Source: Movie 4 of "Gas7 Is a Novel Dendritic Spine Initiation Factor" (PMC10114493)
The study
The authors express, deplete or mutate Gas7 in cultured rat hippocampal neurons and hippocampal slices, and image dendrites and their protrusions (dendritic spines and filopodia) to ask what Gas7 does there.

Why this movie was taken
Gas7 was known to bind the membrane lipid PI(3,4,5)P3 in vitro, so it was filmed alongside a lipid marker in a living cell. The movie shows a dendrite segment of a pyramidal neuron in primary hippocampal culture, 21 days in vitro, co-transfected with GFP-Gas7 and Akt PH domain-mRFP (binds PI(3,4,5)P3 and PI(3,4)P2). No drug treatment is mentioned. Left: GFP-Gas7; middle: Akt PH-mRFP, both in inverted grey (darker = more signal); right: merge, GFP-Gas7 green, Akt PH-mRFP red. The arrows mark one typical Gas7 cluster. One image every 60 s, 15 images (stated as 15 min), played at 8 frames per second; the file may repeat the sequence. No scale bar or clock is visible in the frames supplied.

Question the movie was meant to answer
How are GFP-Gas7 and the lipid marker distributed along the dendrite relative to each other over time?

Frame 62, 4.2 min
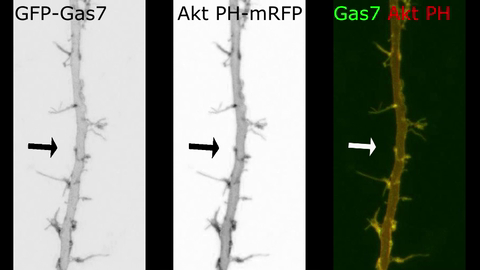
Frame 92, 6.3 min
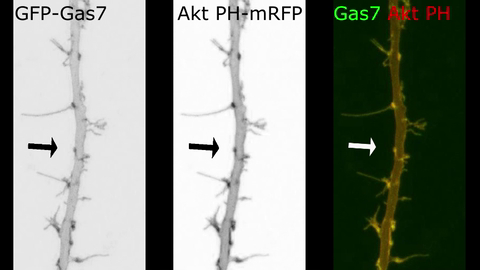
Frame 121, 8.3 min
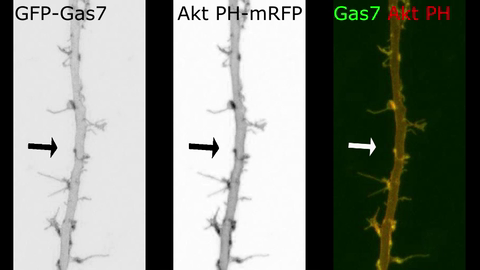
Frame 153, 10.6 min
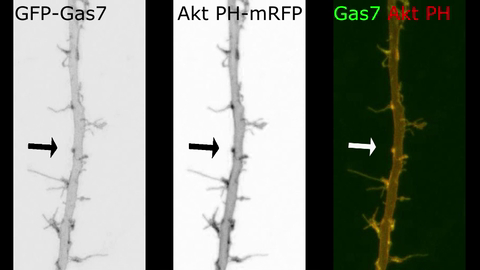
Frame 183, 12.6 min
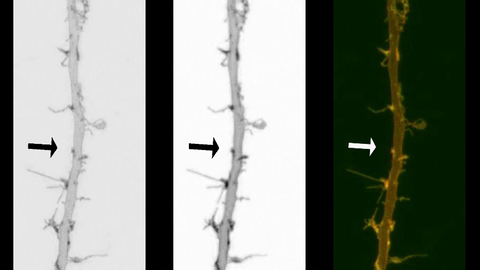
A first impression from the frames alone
Filopodium collapse coincides with a transient rounded lobe carrying a one-sided crescent of Gas7 and Akt PH. Seen: the long single process present at 6.3-6.8 min is about half as long and bent at 7.7-8.3 min. In that same image its root is a rounded lobe with a dense crescent on the shaft side and a paler outer part. By 8.5 min only a compact dense patch remains. Known: phosphoinositide-rich ruffles and cups can fold and close within a minute or two, and Gas7 has been reported on phagocytic cups in other cells. Inference: a retracting filopodium may return its membrane to a basal ruffle or cup, possibly leading to bulk uptake, with Gas7 lining the fold. The event occurs once, and no vesicle can be followed.

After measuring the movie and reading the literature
Brief membrane lobe at a shrinking filopodium's base
In one of 15 images of one dendrite, the base of a thin protrusion that had just roughly halved in reach swells into a small lobe, dense in a protein (Gas7) and a lipid marker on its inner side, and the lobe is gone a minute later; its cause, and any uptake of membrane, are untested.

What cannot be tested comes first. The event was caught once, in 1 of 15 images, at one root. There is no actin marker, neutral membrane marker, z-stack or fluid dye, so neither its cause nor any uptake can be tested here.

What is seen is clear. At 7 min the base of the filopodium above the arrowed cluster is a rounded lobe about 2 um across. Its shaft-side part is dense in both GFP-Gas7 and Akt PH-mRFP (peaks 3.7 and 2.9 times the shaft), its outer part close to shaft brightness. In the previous image the filopodium reached 52 px; now it reaches 27 px and is bent. A minute later only a compact patch remains. The file repeats each image about 15 times, so the two pictures first cited are one sample, and the order of shortening and swelling is unknown.

The link to collapse is weak. The root carries a dense cluster in all 15 images, and a small web is visible at 5 min, while the filopodium was growing. Of two clear shortenings of this filopodium (0-2 and 6-7 min), one had a lobe. Of two swellings of the root (7 and 13-14 min), one came with shortening; the later one, with dense area 50 against 52 px, came with unchanged reach and new short forks. It was forked rather than round, so it may be a different event.

Some measurements favour the collapse idea. At 6-7 min the root gained about as much Gas7 signal as the filopodium lost (+45, -48), and by eye another shortening protrusion had a thicker root at 7 min. But Akt PH gained twice what was lost (+44, -22), and the other intervals do not balance.

The crescent is not selectively Gas7: the Gas7/Akt ratio is 1.18 both before and during the event, and mean density barely changes. Folded or edge-on membrane would look the same. No lumen or departing vesicle is visible, though a small or fast one would be missed.

I favour a brief ruffle at a persistent Gas7 cluster (about 60%, inferred). The source paper already describes Gas7 clusters with small-lamellipodium-like curvature from which protrusions start. Gas7 on ruffles that become holes is known in HeLa cells, and Akt PH vesicles where growth-cone filopodia and lamellipodia disappear are reported. The opened figures (2, 5, 7, 2-1, 7-1) and passages do not show this lobe. The other three movies do not show it, but lack a lipid marker and are not sampled to test it. What is left as new is one observation: such a lobe at an existing filopodium that had just shortened.

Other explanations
(a) Membrane returned by the collapsing filopodium forms the lobe: about 20%. For: Gas7 root gain +45 against distal loss -48 at 6-7 min; the unmeasured upper-left root at 7 min. Against: Akt PH root gain +44 is twice its distal loss (-22); no gain in the 0-2 min shortening; Gas7 root 98 to 129 at 13-14 min without distal loss.
(b) Base or filopodium curled or overlapping itself in projection: about 13%. For: the process is bent at 7 min, and projection hides z. Against: it stays bent without a lobe, and the lobe is about 10 px wide against 2-3 px for the filopodium. Not excluded without z.
(c) Closing macropinocytic or phagocytic cup: about 5%. For: Gas7 patches at HeLa ruffles became holes; macropinocytosis-like PIP3 vesicles occur in growth cones. Against: no lumen, ring or departing vesicle visible; but at 0.19 um/px and 60 s a small or fast vesicle would be missed.
(d) Focus, splice or compression artefact: under 2%.

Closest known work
Nearest: PMC10114493 (source; opened): Gas7 clusters with small-lamellipodium-like curvature at dendritic sites before NEW filopodia. Same: Gas7 lobe or cluster at a base. Left as new: one such lobe seen at an EXISTING filopodium that had just shortened, carrying the PIP marker too.
PMC6802115 (opened): live HeLa GFP-GAS7b patches appear at ruffles and become holes reminiscent of phagocytosis. Differs: not neurons, no filopodium.
PMC3737352 (opened): AktPH in hippocampal growth cones under photoactivated PI3K; vesicles seem to emerge where filopodia and lamellipodia disappear, suggestive of macropinocytosis. Nearest precedent for the first reader's idea. Differs: growth cones, no Gas7, vesicles followed.
PMC8355319 (opened): AktPH enriched in ruffles and circular structures near ruffle bases in macrophages, in 3D.
PMC6097459 (opened): bead-induced phagocytic-cup-like protrusions on dendrites that share molecules with filopodia.
PMC9254409 (opened by keyword): spine PIP3; its text gave nothing on filopodia.
PMC9998662 (abstract only): dendritic filopodia dynamics.

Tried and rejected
Collapse always producing root swelling: rejected for this root (1 of 2 shortenings had a lobe; 1 of 2 swellings had shortening). Preferential Gas7 recruitment to the crescent: not found, ratio 1.18 at both 6 and 7 min. Two independent images of the lobe: rejected, one repeated image. Transfer of signal from filopodium to lobe: fits Gas7 at 6-7 min, fails for Akt PH and for other intervals. Hollow cup or vesicle: none visible, but resolution and interval are limiting. Stable hollow-looking body in Movie 3 after Latrunculin: persists for many images, so not the same event.

